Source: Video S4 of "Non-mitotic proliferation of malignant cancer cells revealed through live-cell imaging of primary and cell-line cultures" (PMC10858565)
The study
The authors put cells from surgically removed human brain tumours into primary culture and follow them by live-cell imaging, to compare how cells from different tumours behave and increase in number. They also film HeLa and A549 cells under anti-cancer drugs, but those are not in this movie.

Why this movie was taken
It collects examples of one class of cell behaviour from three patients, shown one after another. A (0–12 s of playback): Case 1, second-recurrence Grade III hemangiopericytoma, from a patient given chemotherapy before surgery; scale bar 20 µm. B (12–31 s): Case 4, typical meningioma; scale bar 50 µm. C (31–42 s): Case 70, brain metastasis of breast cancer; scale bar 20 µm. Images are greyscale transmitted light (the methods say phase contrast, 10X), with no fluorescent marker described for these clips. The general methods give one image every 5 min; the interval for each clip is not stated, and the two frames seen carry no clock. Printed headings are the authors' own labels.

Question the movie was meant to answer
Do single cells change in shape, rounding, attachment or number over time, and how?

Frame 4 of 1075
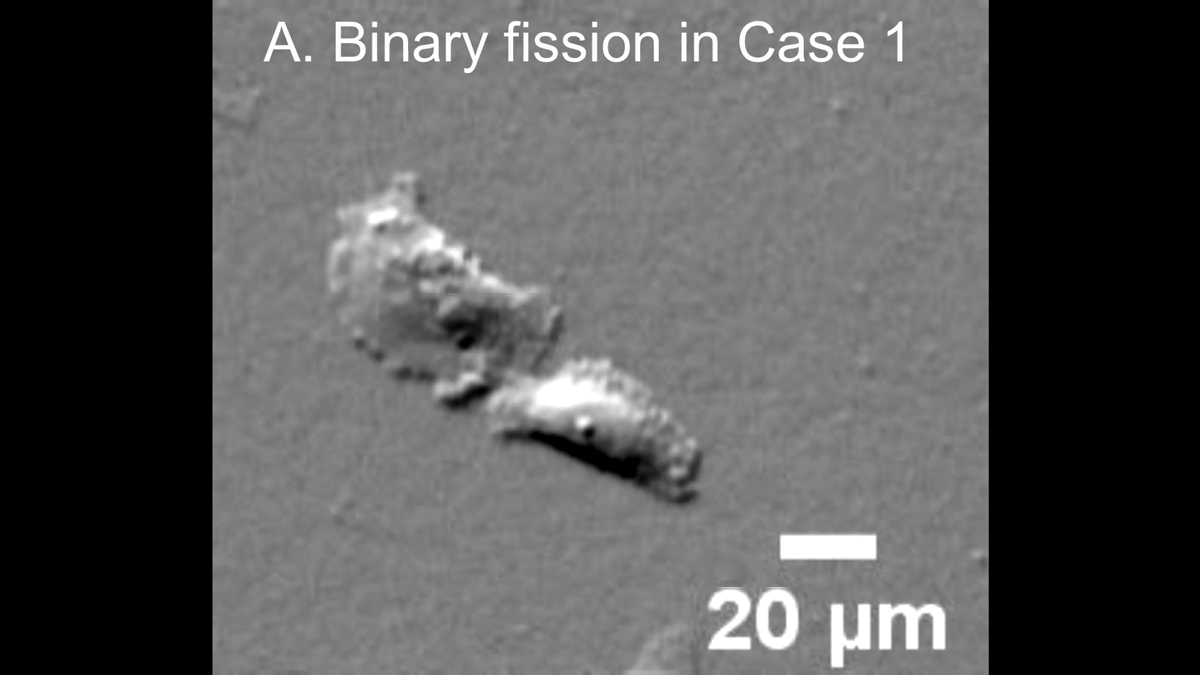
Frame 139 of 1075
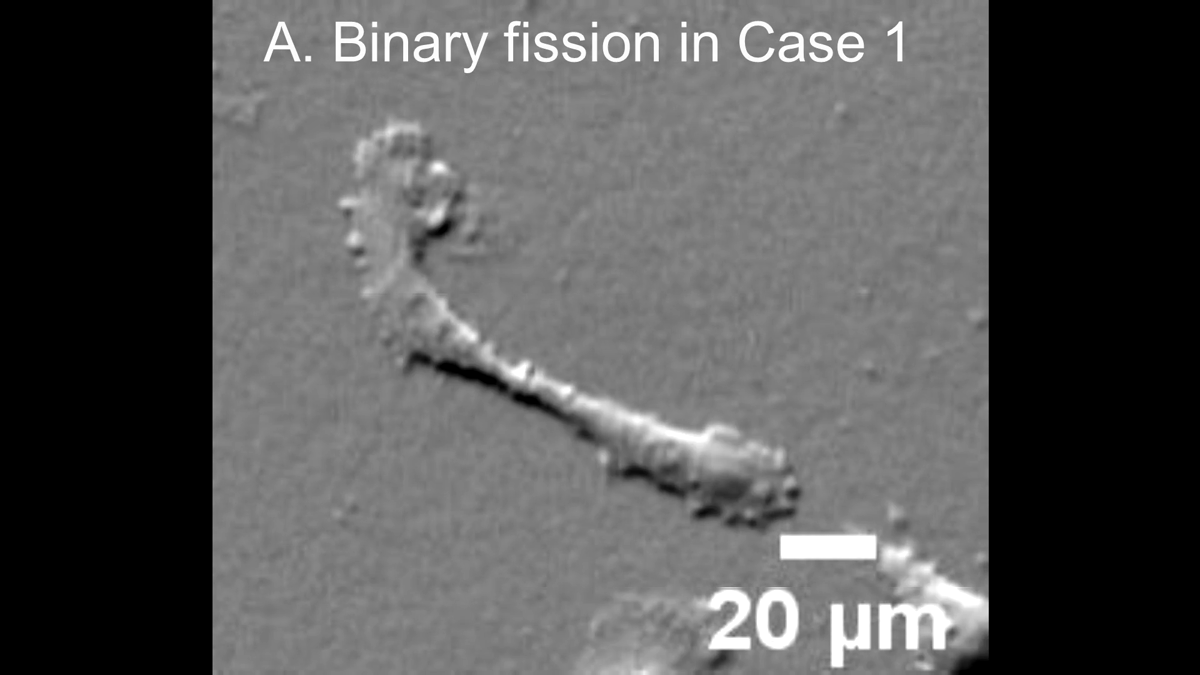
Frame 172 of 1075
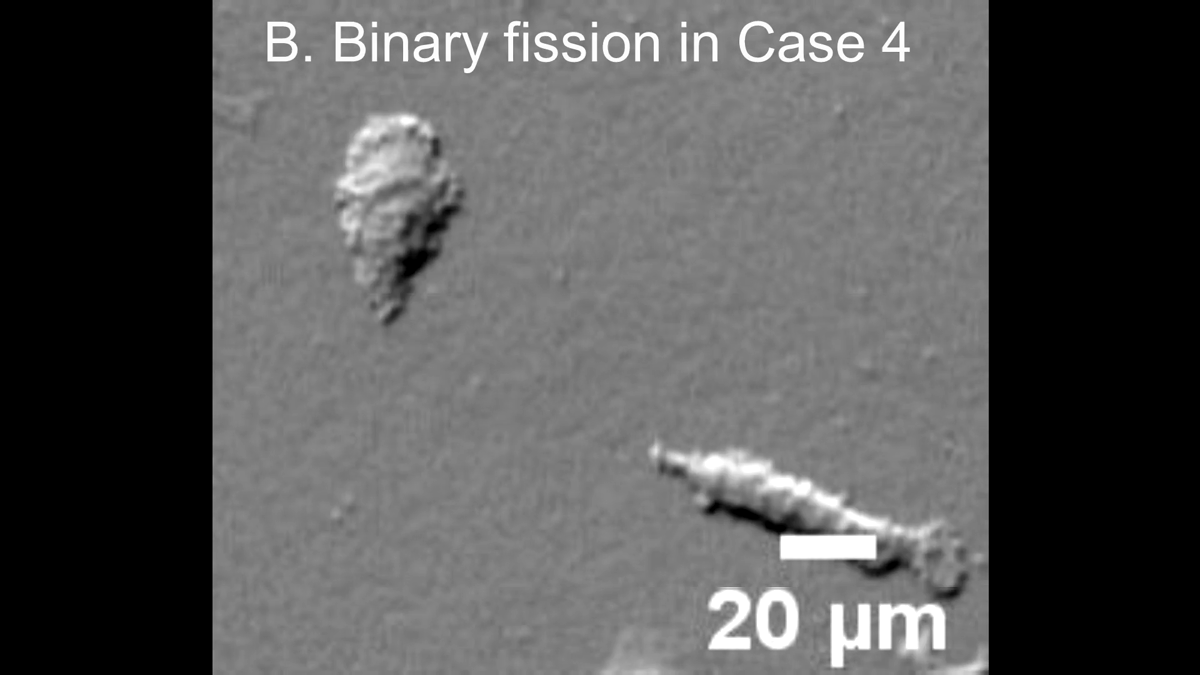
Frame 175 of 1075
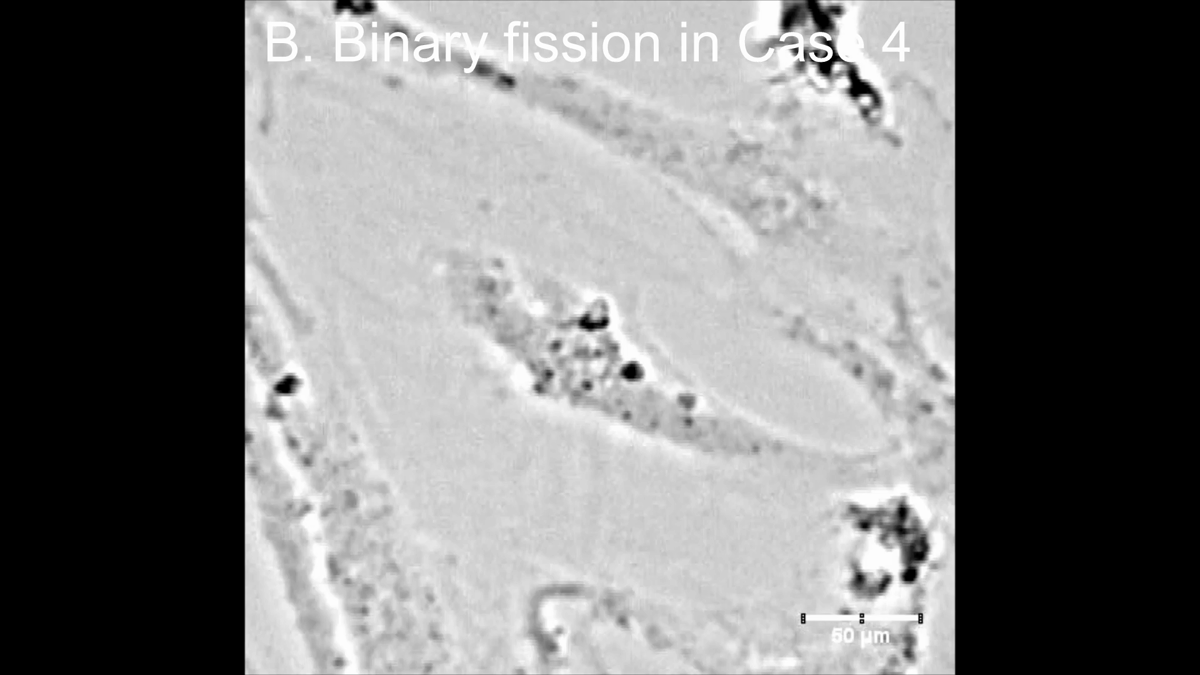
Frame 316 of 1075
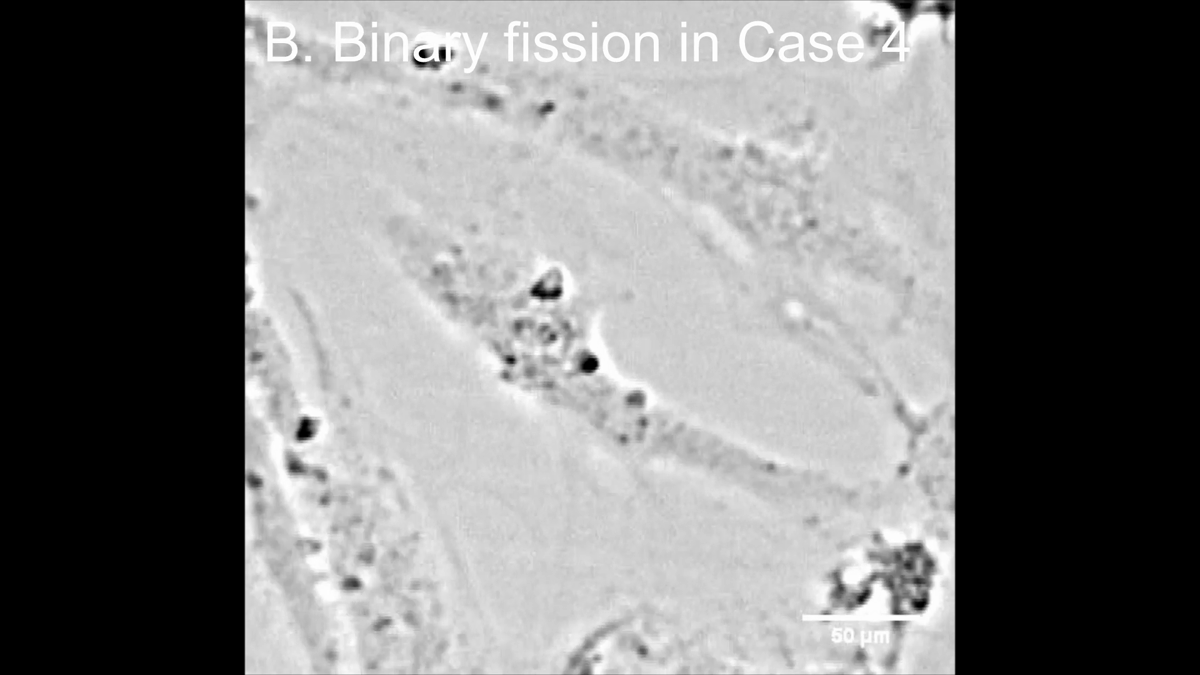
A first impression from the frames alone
A spread tumour cell pulls itself in two without rounding, and the rear piece fills from a narrow arm before the break. Seen: at frame 95 the rear is a broad corner plus a narrow arm. By 139 the arm tip is a wide ruffled lobe, by 156 it is a thick body on a thin thread, and at 172 both pieces are separate and recoiled. The cell never becomes a sphere. Inference: bulk cytoplasm moved rearward as the waist drained, so the rear product was built by redistribution rather than by a furrow. This could be traction-driven cytofission, late abscission of linked sisters, or loss of an anucleate fragment. Established: traction-driven cytofission is known in other cells, so the open points are its occurrence in this primary tumour and the nuclear content of the rear piece.

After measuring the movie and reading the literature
One tumour cell pulls apart without rounding
In one filmed brain-tumour cell, a spread body stretches into two lobes, thins to a thread and snaps without rounding up; both pieces are large, but nobody has shown that either contains a nucleus or goes on to grow.

No test of nuclear content, midbody or force can be run on this film: it has no marker. What follows is one cell, 1 of 1, seen once.

The observation holds. A spread Case 1 tumour cell, touching a neighbour at its front, becomes a long body with a broad rear corner and a narrow side arm. The neighbour moves off around frame 129. The arm tip ruffles and widens at frames 137-141, the corner lets go and is drawn into the arm, the middle thins to a thread, and the thread breaks at about frames 159-163. Both ends recoil. The cell never rounds up in the sampled frames.

The waist narrows from about 25 um at frame 95 to 9.5 at 139 and 2.7 at 153. As a proxy for bulk I integrated the relief along its shear direction. It stays at 60-64 units for the parent and 39-43 for the neighbour while both change shape, and at 34-36 for the rear from frame 141. The arm climbs from 1.7 to 34.5. Everything behind the later break climbs less, from 20-25 to 35, and part of that early jump may be segmentation. So 'the arm fills' is right, while 'bulk cytoplasm moved rearward' is only partly right: a tenth to a quarter of the cell crossed the plane, and most of the lobe is the old rear corner relocated.

The rear piece holds about 56% of the parent by subtraction, or 62% against the direct totals, which are some 8% short because the front is cut by the window. It is not a small remnant, but an even split is not shown.

The best reading is traction-driven fission of a large interphase cell, perhaps multinucleate, a kind Case 1 cultures contain. Traction and nuclei are inference. No nucleus is clear in parent or products, while the neighbour has a smooth dome and a dot, so loss of a large nucleus-free piece is a serious rival. Late abscission is less likely, since the later waist began as a broad body, but the clip starts too late to exclude a recent mitosis.

The heading covers mixed events: of three clips, Case 4 rounds up and looks mitotic, and Case 70 is unclear. One A549 event resembles Case 1, but ends with a small compact piece.

The paper already says this cell gave two daughters without rounding. I add size balance and arm filling in one cell. Fig. 4 and others stayed unopened. 'Proliferation' goes beyond the film. I score it low.

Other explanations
1. Loss of a large nucleus-free piece (about 30%). For: no clear nucleus in either product, while the neighbour shows a smooth dome with a persistent dot; Case 1 cells shed pieces. Against: each piece is a large share of the cell, but size does not exclude it. Which piece would lack the nucleus is unknown.
2. Late abscission of still-joined sisters (about 15%). For: the clip starts too late to exclude a previous division; small beads appear on the thread. Against: at frames 43-95 the cell is one broad body, about 25 um wide at the later waist, and the waist forms de novo. A midbody could be below resolution.
3. Mitosis in a flat cell (about 3%). Against: no rounding, no plate. Case 4 shows both, but in different contrast, so it is an imperfect positive control.
4. Two overlapping cells parting (about 2%). Against: no internal border seen.
Artefact of editing or display: not supported.

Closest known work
Nearest is the source, PMC10858565 (opened by passages): same cell, same main claim. Left as new: only the measured waist, arm filling and size balance in that one cell.
PMC2669054 (opened by passages): filmed myxofibrosarcoma lines; multinucleation from failed cytokinesis. Same: mesenchymal tumour cells, possible origin of multinucleate parents. Different: not fission.
PMC11394378 (opened by passages): amitosis review; nuclear budding, no hit for cytofission.
PMC10958491 (abstract only): asynthetic fission of zebrafish skin; different cell.
From memory, not retrieved: interphase cytofission after failed cytokinesis in human cells, and traction-mediated cytofission in Dictyostelium. Leads only, not tests.

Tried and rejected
Moment estimate of bulk over a cut region: negative or drifting before the waist narrows, so rejected for early frames. Wiener relief inversion: streaky; showed no decisive nuclear dome in the parent, and its failure to find one is weak evidence because it was not validated on a known nucleus in a spread cell. Front bulk in a 230-px window: truncated as the piece leaves, so the fall to 2.6 is not a loss. Case 4 as a repeat: rejected. Speeds and durations: not given, interval not stated. My first wording 'near-equal halves' was narrowed to 56-62% because the direct totals disagree by about 8% with the parent value.

